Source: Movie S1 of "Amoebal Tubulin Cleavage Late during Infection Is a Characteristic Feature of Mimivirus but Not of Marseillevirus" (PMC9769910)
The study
The authors infect the free-living amoeba Acanthamoeba castellanii with one of two giant DNA viruses, Mimivirus or Marseillevirus, and compare what each infection does to the host cell and its cytoskeleton, using fixed-cell staining, Western blots and live imaging.

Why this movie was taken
It is the live record of the Mimivirus infection; a companion movie covers Marseillevirus. Amoeba trophozoites were infected at a multiplicity of 10 with wild-type Mimivirus particles stained with SYBR Green I, a DNA dye (green). The grey image is transmitted light (DIC), showing the cells; the cytoskeleton is not labelled. To follow early infection, the authors kept cells in PYG medium with 1% low-melting agarose, which restrains their movement. Single panel, apparently cropped from a larger tiled field; stitching can leave a vertical line in the image. The supplement says recording lasted 16 h; the text says imaging of Mimivirus-infected cells began 0.5 h after infection. Frame interval and scale are not given, and no clock is printed in the frames supplied.

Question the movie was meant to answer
How do the shape, size and movement of the amoebae compare over the course of Mimivirus infection, and if they differ, when?

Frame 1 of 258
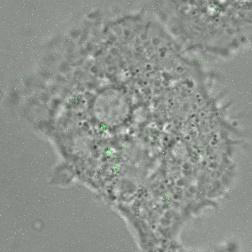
The main cell is an Acanthamoeba castellanii trophozoite, a crawling, feeding amoeba that is still spread and polarised. Actin polymerisation normally pushes out its broad, thin leading lamella and spiky acanthopodia, while actomyosin contraction retracts the rear. Here a thin, almost granule-free margin fans out on one side, fine spikes project from the opposite flank, and a stalk tapers away at one end, so the cortex still looks able to hold an extended shape. Direction of travel cannot be judged from one frame. The cytoplasm is packed with granules and vesicles, as expected of a phagocyte. The large round body could be the nucleus or a vacuole; I see no clear central nucleolus to decide it.

Mimivirus exploits this appetite: from other work, its large particles are phagocytosed, open inside the vacuole and release their genome, which builds a cytoplasmic virus factory. The few SYBR Green spots, several beside the round body, are probably incoming particles or clusters already engulfed, although one plane cannot exclude particles lying on the surface. The dye reports input DNA, not replication.

The cell thus appears to be early in infection, with no visible rounding. The experiment asks whether and when infection changes its shape, size and movement.

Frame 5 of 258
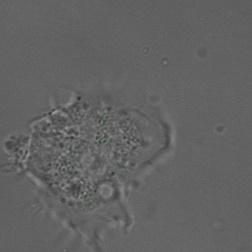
The first amoeba keeps crawling in place and remodelling its edge through frame 4. Its body stays spread, the tapering stalk persists, and the spiky flank gives way to cytoplasm spreading outward, so actin-driven protrusion probably still works. The SYBR Green spots shift by short distances between frames but stay among the granules near the round body. This makes engulfed particles, carried in vacuoles by cytoplasmic flow or transport, more likely than particles loose on the surface. The round body shows no clear filling or emptying, so its identity stays open.

At frame 5 the neighbouring cell, background and contrast all change at once, so this is most likely a cut to another field or cell, and its smaller outline cannot be read as shrinkage. This amoeba is also polarised: it extends a broad, granule-free lamella opposite a knobbly, spiky end, with granular endoplasm between. Its SYBR signal is barely detectable, so its particle load is unclear. Neither cell has rounded.

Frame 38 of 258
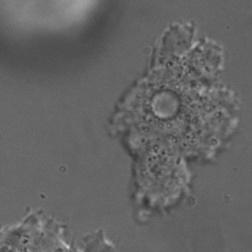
The amoeba seen at frame 5 crawls, the clearest net locomotion so far. Through frame 10 its clear lamella and its knobbly rear both advance, carrying it about a quarter of its length, while free particles drift another way, so a field shift does not explain it. Thin retraction fibres trail behind, as expected if actin assembly pushes the lamella and actomyosin pulls the rear in. Its SYBR Green signal, weak at frame 5, stays in the granular cytoplasm behind the lamella, travels forward with the cell and is clearest at frame 10. That is what engulfed input particles carried with the endoplasm would do.

A different amoeba is in view from frame 11. It stays nearly in place but reshapes from two lobes to three and then to a broad mass, keeping short acanthopodia, before another cut at frame 35; size cannot be compared across these cuts.

The round body in this second cell looks like a contractile vacuole. It enlarges to frame 17, turns ragged by 19–22, is gone at 23 and reappears small by 29–34. This fits filling, discharge and refilling, so osmoregulation probably continues. The large smooth vacuole at 38 suggests a filled stage, if that cell is comparable.

SYBR Green is not evident inside the cells after frame 10. Bleaching, dilution, genome release or low particle load could explain that, so it does not show viral clearance.

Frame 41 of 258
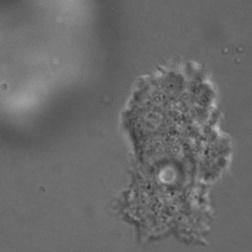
The amoeba at frame 38 stays spread and nearly in place through frame 40, remodelling its margin locally rather than crawling away. One lobe at its upper end becomes a rounder, clearer cap while the granular endoplasm shifts behind it, so the cortex is still active. The neighbour along the lower edge is livelier: its spiky margin gives way to a smooth, advancing lobe within two frames, probably driven by actin-based protrusion.

The large vacuole stays smooth and round, and if anything widens slightly, which fits a contractile vacuole in its filling phase, but no discharge is seen.

At frame 41 the outline, neighbours and background all change together, so another cut or stage shift is likely. Its smaller vacuole therefore cannot be read as emptying. This amoeba is elongated, with a broad lobed end and a ragged, spiky one, and a faint ring away from the vacuole could be its nucleus. No cell in focus has rounded, and neither SYBR Green signal nor a virus factory is evident.

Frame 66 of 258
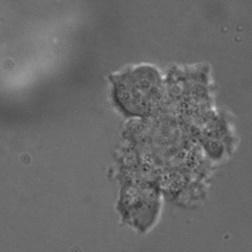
The same amoeba stays in view throughout this interval and anchored near one spot, but it loses its single long axis and pushes out lobes in several directions. A side lobe spreads and reshapes, clefts divide the body, and by frame 66 two smooth-edged lobes bulge from the upper and lower ends on the same side, while spikes remain elsewhere. Local protrusion therefore still works, probably by actin assembly, or by cortical contraction driving cytoplasm into weak spots as blebs. Without one dominant front, the lobes yield little net travel. Agarose restraint could cause this as readily as infection.

The contractile vacuole is round through frame 49, ragged at 53, a small ring at 58, a vesicle cluster at 62 and no longer evident at 66. This supports discharge followed by vesicles fusing to refill, although focus shifts contribute and the sampling cannot time the cycle.

The faint ring suggested as a nucleus cannot be followed. The cell has not rounded or clearly shrunk, and no virus factory or SYBR Green signal is evident.

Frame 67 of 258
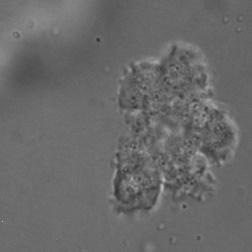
The amoeba has redistributed its cytoplasm among its lobes without moving off. The upper smooth lobe has drawn in and its edge is crinkled, a lobe beside it now stands out, and the lower lobe is shorter and blunter. On the opposite flank, granules fill a lobe whose outer margin was a faint, clear veil, so endoplasm has probably flowed into it. These changes are larger than those between earlier neighbouring frames. The field also jumps upward, carrying even the stationary specks, and the out-of-focus body changes, so a time gap or stage and focus adjustment probably separates the two frames. The speed of remodelling cannot be judged.

A smooth bulge turning crinkled as it withdraws would suit a bleb whose actin cortex has reassembled and contracted, although retracting lamellae and focus changes could look similar. Either way, the cortex can still protrude and retract.

A small round profile beside the lower cleft could be a refilling vacuole or a surface bulge. The cell remains spread, without rounding, a recognisable virus factory or SYBR Green signal.

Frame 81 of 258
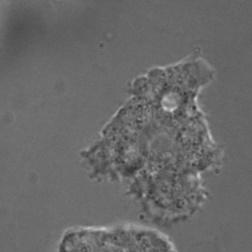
The amoeba absorbs its bulging lobes and rebuilds itself as a roughly triangular cell, still without moving off. The rounded lower lobe merges into the body by frame 72 and the opposite side lobe is gone by 74, while a spiky corner grows out and persists. By frame 81, smooth, straight to concave margins run between spiky corners and a clear upper lamella. Such edges suggest a contractile actomyosin cortex pulling between adhesion sites, so tension and protrusion probably both survive.

The contractile vacuole refills: a small vacuole at 69 looks irregular at 72, is clearly larger by 74, then hardly grows to 81. Vesicle fusion probably feeds the early growth; no discharge is seen.

A granule-poor body with a faint rim appears centrally at 74 and again at 76 and 81. It is probably the nucleus, but a young virus factory can also exclude granules, and no SYBR signal helps decide.

The neighbour comes into view mainly because the whole field shifts upward, at 68 and again at 72–74. Between 74 and 81 its front flattens and holds its place or draws back slightly, so it reshapes without clear crawling. Neither cell rounds.

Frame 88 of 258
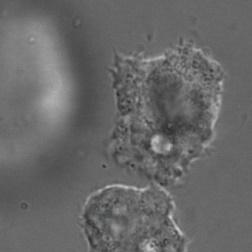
The main amoeba in view contains a large dark, granule-poor domain, about a third of its projected area, which had no counterpart at frame 81. From 82 to 87 it has a paler centre, and at 88 it still fills the middle of the cell. This is the first good candidate for a Mimivirus factory: these grow into large cytoplasmic domains that exclude organelles and raise the cell surface (PMC1828621). The surroundings jump between 81 and 82, so its growth was not seen and this may be another cell; simply thicker cytoplasm could also look dark, and no SYBR Green signal helps decide.

The cell is still polarised, with a smooth domed front and a ragged, knobbly rear. It stays nearly in place to 87 while its pointed front broadens, a modest, probably actin-driven change. Its compactness cannot be read as shrinkage or virus-induced rounding across the cut.

By 88, after another jump, the cell is broad and spiky-cornered, and the neighbour's smooth lobe lies at its rear. The similar layout suggests the same pair, but speed cannot be judged.

The contractile vacuole holds nearly steady as a large ring through 87, then appears smaller and two-lobed, which would fit discharge followed by vesicles fusing, or a focus change.

The large blurred body nearby is out of focus and cannot be counted as a rounded amoeba.

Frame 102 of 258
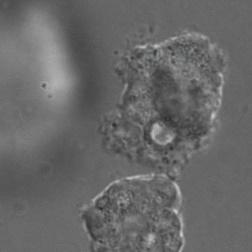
Both amoebae remain spread and keep remodelling their edges, with little net travel. The main cell's notched upper margin briefly flattens, notches again, then becomes a smooth dome by frame 100. Its spiky upper corner is blunted while a knobbly lobe spreads low on the same flank. This back-and-forth fits local, probably actomyosin-driven protrusion and retraction without one lasting front.

The neighbour's indented front fills out into a continuous dome by 95, then stays broad to 102 without advancing past the main cell. A small rounded bulge appears at the main cell's rear between them, perhaps a bleb or a retracting remnant. The cells stay separate, with no sign of fusion.

The two-lobed contractile vacuole rounds up by 93 and enlarges slightly, which favours vesicle fusion and refilling over a focus change alone.

The main cell's dark, granule-poor domain persists throughout. A faint round outline beside the vacuole is a nuclear candidate lying apart from it, which makes the domain less likely to be the nucleus and leaves a virus factory or thick cytoplasm as the main readings. I see no SYBR Green signal inside either cell, and neither rounds.

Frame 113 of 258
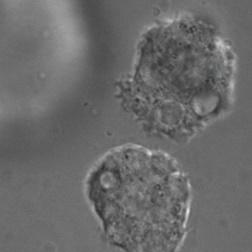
The main amoeba keeps both a dark, granule-poor domain and a separate rimmed body, which together look like a virus factory with the nucleus displaced beside it. By frames 111–116 in this phase of infection such a pairing would be expected: here the domain spans roughly a third of the cell, and at 112 it shows a dark disc with a ringed centre, while the round outline of 102 recurs at 106 and is distinct at 113. In infected amoebae, electron microscopy shows the factory filling the cytoplasm and the nucleus pushed to the periphery (PMC1828621). Thick cytoplasm and another vacuole remain possible without a DNA signal.

The contractile vacuole enlarges toward the rear margin by 109–110, is not evident at 111, and is large again at 113, now closer to one flank. This favours discharge and refilling. However, the field jumps before 103, 109, 111, 112 and 113, so time gaps and focus changes lie between these views and the cycle cannot be timed.

The side lobe bulges smoothly at 103–107, then is crinkled and reduced to a ragged tuft, while the notched front becomes a dome. Cortical contraction probably drives this retraction, leaving the cell modestly more compact, but still asymmetric and spiky, so not clearly rounded.

The neighbour narrows rearward behind its domed front. Both cells and the out-of-focus body shift together, so little of that displacement is crawling.

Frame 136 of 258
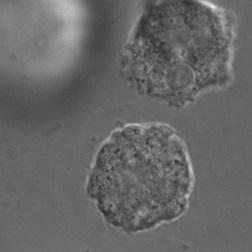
The neighbouring amoeba loses its front-rear polarity and becomes compact, the nearest to rounding so far. It is blunt-ended once its rear comes into view, and the fine spikes at its front at frame 117 disappear, leaving a nearly circular, scalloped outline by 131–132 that persists at 136. Its width hardly changes, so this is not clear shrinkage. A field jump just before 131 hides the final step. Cortical contraction with weaker directed protrusion probably explains it, but one cell cannot separate infection from a pause or agarose restraint. The main cell stays angular and spiky, so any rounding is not synchronous.

The main cell's large vacuole is gone by 117, leaving small vesicles. The neighbour's vacuole enlarges, reaches the margin by 121, dwindles at 125 and is only a small bright spot by 132, which fits discharge. Neither large vacuole is back at 136, though unseen cycles are possible.

The main cell's rimmed body keeps a similar size through its vacuole's disappearance, fading at 128–132 and sharpening at 136, probably with focus. The neighbour shows a similar rimmed body near its rear at 123–124. Both are probably nuclei, although no clear nucleolus is visible. In the main cell the large dark domain lies apart from this body, with a paler centre at 116 and 125; it remains the best virus factory candidate, and no DNA signal tests it.

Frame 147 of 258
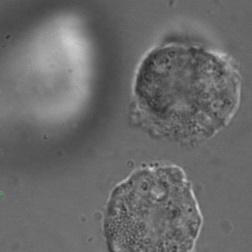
The neighbour shows the clearest sign yet of virus assembly. At frames 137–140 a smooth, granule-poor disc near its front is ringed by fine, uniform grains, and by 147 such grains pack one side of the cell. Newly made Mimivirus particles are known to gather around the edge of the factory in just this way (PMC1828621), so the disc is probably a factory and the grains progeny, although a nucleus among ordinary granules could look alike.

The main amoeba is now compact and nearly circular, with a smooth upper arc and a knobbly fringe along its lower flank. It is already so at 137, after a large jump in the field, so its angular corners were lost out of view. Retraction of adhesions and actomyosin contraction probably outweigh protrusion. Its width falls little, so this is rounding rather than clear shrinkage.

The neighbour's scalloped disc has become a cell with a flattened, angular front by 145–147. Its rounding at 136 was therefore reversible, which weakens it as a sign of infection; its rear lies outside the view, so its length is unknown.

The rounded main cell still has a working-looking vacuole: a small bright one at 137–142 is gone at 143 with the outline unchanged, as in a discharge, though focus could contribute. One near the neighbour's front at 147 may be filling. One SYBR Green spot appears at 147, outside both cells.

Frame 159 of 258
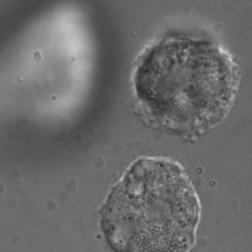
The main amoeba stays rounded through the whole interval, so its rounding now outlasts the neighbour's. Its diameter hardly changes, so it is still not shrinking. The cell is not inert: its granules keep rearranging, the knobbly lower fringe draws in somewhat, and by 157–159 the upper and side margins become rougher. A pale vacuole-like spot returns near its lower side by 157–159, probably a vacuole refilling. The cortex probably still ruffles locally without organising a front. Infection could be weakening polarity, but agarose restraint or a long pause remains possible.

The neighbour stays polarised, its squared front narrowing into a blunt cap by 153–159. It keeps a small vacuole near the front, with no clear discharge. Its fine, similar-sized grains partly outline a smoother zone at 151–153, then the patch moves from one side toward the rear centre, probably carried by cytoplasmic flow. Grains bordering a smooth zone again suggest progeny leaving a virus factory, but ordinary granules or focus changes could look alike.

A SYBR Green spot appears intermittently at changing places outside the cells, probably a drifting stained particle or debris; it shows neither uptake nor release.

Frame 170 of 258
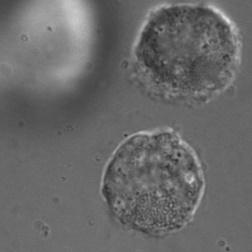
The neighbouring amoeba withdraws its front and rounds up a second time. Its cap swells into a smooth lobe with a notch beside it by frames 161–163, then sinks back from 166, leaving a nearly circular cell with a small crinkled remnant. Cortical contraction probably reabsorbed the lobe and no new front replaced it. The cell shortens slightly but keeps its width, so it again rounds without clear shrinkage. With the main amoeba still rounded, both cells now lack polarity together for the first time, which fits infection weakening directed protrusion better than one isolated pause would. Agarose restraint remains possible.

The neighbour's fine granules form a denser, more even patch at its rear by 166–170. Such uniform packing strengthens the case for accumulating progeny virus, and new virions would lack the SYBR Green given to input particles, but focus could sharpen ordinary granules too.

A small vacuole appears on the neighbour's flank from 166. The main cell's pale central spot fades at 166, through discharge or focus.

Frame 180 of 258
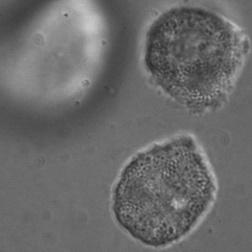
Both amoebae are gaining fine, similar-sized grains, which strengthens the case that Mimivirus progeny are accumulating. In the main cell they form a band along the lower side from 171, and by 178–180 they lie in regular rows around a dark, granule-poor zone. Grains ordered into a sheet beside such a zone resemble the crystal-like layer of virions reported at the bottom of Mimivirus-infected amoebae, around and below the factory (PMC1828621). This zone is therefore a plausible factory. Mimivirus virions are large enough to see by transmitted light, and grains roughly one-thirtieth of the cell's width would suit them if these amoebae are about 25 µm across.

In the neighbour, the rear patch of 170 gives way to fine stippling over much of the cell at 172–177; the cell looks sparser at 178–179 and densely stippled again at 180. The field jumps before 171, 178 and 180 and the edge halos thicken, so the plane of focus changes and how fast grains spread cannot be judged.

The neighbour pushes out a blunt corner by 171, looks rounder at 178 and is sharp again at 180, so its cortex still deforms without building a broad lamella. The main cell's ragged fringe retracts on one flank, probably by cortical contraction. Neither cell clearly shrinks or lyses. The neighbour's pale vacuole is missing at 178 and back at 180, through either discharge or focus.

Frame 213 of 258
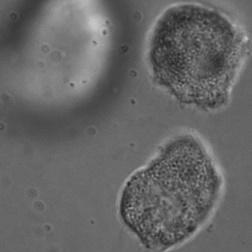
The neighbouring amoeba breaks its rounded shape again, so its second rounding was also reversible and gives weaker support to a lasting loss of polarity than I suggested at frame 170. Its blunt corner persists to frame 192. After a jump in the field the cell is already pear-shaped with a smooth dome at 193, so how quickly the lobe grew is unknown, and by 213 a concave flank sets it off. Granules fill the lobe almost to its edge, with no broad clear lamella, so cortical contraction probably pushes cytoplasm into it, though actin assembly could contribute. There is little net travel.

Fine grains remain densely packed throughout this cell, consistent with progeny virus. Its pale vacuole lasts to 192 and is replaced across the jump by an irregular granule-poor centre at 193–208; this could be a virus factory ringed by virions, the nucleus, or a changed focal plane.

The main amoeba keeps its rounded body, with a dark granule-poor zone among dense grains at 191–213, again a plausible factory. Its lower fringe gathers into a granule-filled skirt with a concave side, probably still attached there. Neither cell clearly shrinks or lyses, so the extra particles outside cannot be called released virus.

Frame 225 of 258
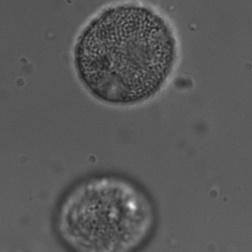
Both amoebae in view from frame 220 are rounded, and fine grains pack them almost to their edges, the strongest sign so far of late infection. The out-of-focus body and the surroundings change abruptly between 219 and 220, so a time gap or field change is likely and I cannot say these are the same cells or how fast they rounded. Up to 219 the earlier pair stays asymmetric: the neighbour sharpens its lobe into a corner and the main cell keeps its skirt.

The upper cell now has a smooth margin without lamella or spikes, suggesting that cortical tension outlasts directed protrusion and adhesion is reduced. Its grains are evenly spaced, about one twenty-fifth of the cell's width apart. That is about 1 µm if the cell is 25 µm across, which suits packed Mimivirus particles of about 0.65 µm (PMC1828621), so they probably are largely progeny. A granule-poor patch beside its lower margin at 223–225 could be a vacuole or a virus factory.

The lower cell is oval with a pale, vesicle-like notch. Another jump precedes 225, after which the lower cell lies out of focus, perhaps lifted off the substrate, and the pair may again be different cells. Neither is clearly smaller than the earlier pair, and neither has lysed.

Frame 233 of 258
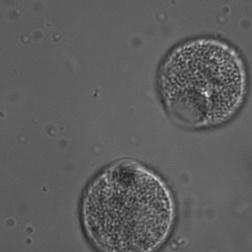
The rounded upper amoeba probably still regulates its water, so late infection has not shut down all its physiology. The granule-poor patch at its lower margin, pale and irregular at frame 225, becomes a rimmed, round vacuole by 230–232. This fits small vesicles fusing into a filling contractile vacuole and makes my virus factory alternative for that patch unlikely.

A better factory candidate is the smooth central zone that fine granules encircle by 229–232. Mimivirus factories are known to exclude organelles and carry newly assembled virions at their rim, but the nucleus or a small focus change could look similar. Through 232 neither cell builds a lamella or crawls.

At 233 cell positions and surroundings jump, so identity is uncertain. Both amoebae are round and densely granular, one with a large vacuole against its edge, the other with a clear cap that could be a bleb or vacuole. They look about a tenth narrower than the previous upper cell, but different cells or focus could explain that. Neither has visibly lysed.

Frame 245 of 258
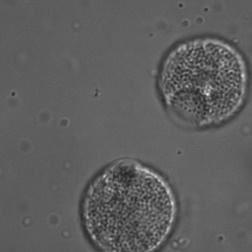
Both amoebae now appear immobile as well as round. A speck fixed beside them keeps its place, so the field is steady, yet neither cell shifts, builds a lamella or clearly changes width. Loss of directed protrusion or adhesion, agarose, or both could hold them there. Free particles outside change position from frame to frame, probably by diffusion or drift, and both outlines stay intact, so they are no evidence of lysis.

The upper cell changes inside. Its smooth, clear pocket at frame 233 gains fine grains from about 237–239, and by 241–245 separated grains stipple its inner part, leaving a clear crescent at the margin. Densely packed cytoplasm, probably rich in Mimivirus progeny, may be spreading across a vacuole or into a bleb; virions entering the pocket, or a small focus change, are also possible. My simple vacuole reading at 233 is therefore less secure, and no discharge is seen. The lower cell's clear cap persists, more like a stable vacuole or stalled bleb than a cycling protrusion.

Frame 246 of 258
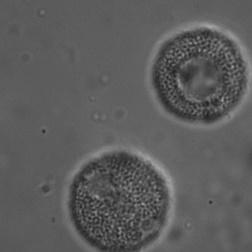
Both amoebae stay round, intact and crowded with fine granules, and a different level of their interior is now in view. The edge halos reverse between frames 245 and 246, so the plane of focus has changed, perhaps with a time gap. The vanished clear pocket and cap therefore cannot be read as discharge or bleb retraction.

In the upper cell, granules now ring a large, smooth, mottled centre almost half the cell's width. A mature Mimivirus factory excluding organelles, with new virions packed around it, would look like this, and the size makes a nucleus alone less likely. However, the crisp, partly bright rim also suits a large vacuole, and no SYBR Green signal helps decide. The lower cell has only a small granule-poor patch and small vesicle-like rings near its flank, so any factory there is less clear or out of plane.

Both cells move only slightly and unequally, without a lamella. Their slightly wider outlines could be optical, so neither shrinkage nor swelling is shown.

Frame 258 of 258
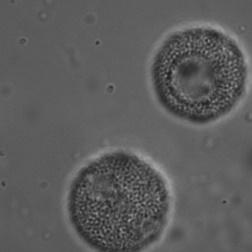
Both amoebae end the movie round, immobile, densely granular and intact, so shape and movement are stable at this late stage. Neither cell builds a lamella, changes width or breaks its margin. Directed protrusion or adhesion has probably failed, although agarose may contribute.

The cytoplasm is not frozen: the fine granules, probably including many Mimivirus progeny, change pattern within their layer, through Brownian jostling or slow flow. In the upper cell they keep surrounding the smooth centre, which drifts slightly sideways without clearly filling or emptying. That persistence modestly favours a virus factory over a cycling contractile vacuole, but its softer rim at frame 258 may reflect focus, and a stalled vacuole remains possible. The lower cell's granule-poor patch fades slightly.

Across the movie, spread, motile amoebae give way first to reversible rounding, then to lasting roundness. Cuts prevent timing this or proving shrinkage. From other work, lysis releases Mimivirus, but none is seen here; outside particles simply come and go.

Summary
Acanthamoeba crawls by coupling actin-based protrusion to actomyosin contraction, and Mimivirus enters through its phagocytosis. From other work, the viral genome then builds a cytoplasmic factory that displaces organelles and is surrounded by new virions (PMC1828621). No clock is shown and many cuts interrupt the record, so times are frame numbers. Amoebae were spread and spiky early on; SYBR Green spots, probably engulfed input particles, lay inside the first two cells, and the second crawled about a quarter of its length in frames 5–10. Through about frame 113 later cells kept remodelling lobes and edges with little net travel, while contractile vacuoles appeared to fill and empty. From 82 one cell held a large dark, granule-poor domain, probably a virus factory, beside a rimmed body, probably its nucleus. From 131 to 170 two neighbours rounded at different times; one re-extended, then rounded again. Fine, uniform grains, probably progeny virions, ringed a smooth disc in one cell at 137–140 and spread through both by 180–191, yet one still pushed out a lobe at 193–213. From 220, amoebae that may be different cells were round and densely granular, and those in focus at 233–258 stayed round, immobile and intact. The companion lysis movie shows similarly packed cells bursting to release such grains, which supports their being virions. The cytoskeleton was unlabelled, so its role is inferred, and no lysis was seen here.

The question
The movie answers this partly. Shape changes most clearly: amoebae are spread, lobed or spiky at frames 1–113, intermittently rounded at 131–219 and lastingly round at 233–258. Movement falls from crawling (5–10) to remodelling in place, then to immobility by 233–245, but agarose restrains the cells and no uninfected control is shown. Size is least certain. Rounded cells cover roughly 40% less area than the spread cells of frames 10–66, if magnification is constant, but cell identity and focus change, and flattened cells lose footprint on rounding without losing volume. Most of this loss accompanies rounding; from 170 to 258 the change is slight. In another study at the same multiplicity, Mimivirus-infected A. castellanii lost 42% of their area, half their speed by about 4.5 h, and half of them had rounded by about 9 h (PMC11285858). The order here agrees, but frame numbers do not give hours post-infection. Rounding comes earlier in the companion Marseillevirus movie, where cells are round within about the first fifth of its frames.

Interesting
1. A factory-like domain and grains appear before shape change stops: a domain from 82, grains by 137, dense by 180–191, while one cell still deformed at 213. Virion production and cortical shutdown could be separate steps. Moderately sure of the order, less of the identities. Test by tracking single cells with labelled actin, capsid protein and DNA, with uninfected agarose controls.

2. Rounding was asynchronous and at first reversible (136, 147, 170, 193–213). Cells may pass through unstable polarity before commitment, or simply pause under agarose. Moderately sure of the reversals, unsure of the cause. Test by scoring circularity in many cells across multiplicities, with and without agarose, then washing agarose away.

3. Vacuole filling and loss apparently outlasted the first rounding: a rounded cell lost a small vacuole at 142–143 and regained one by 157–165, and one seemed to refill at 230–232, but the large smooth centre at 246–258 did not cycle. Osmoregulation may stall late, or that centre may be a virus factory. Low to moderate confidence. Test with fast imaging of a contractile-vacuole membrane marker plus fresh DNA staining.

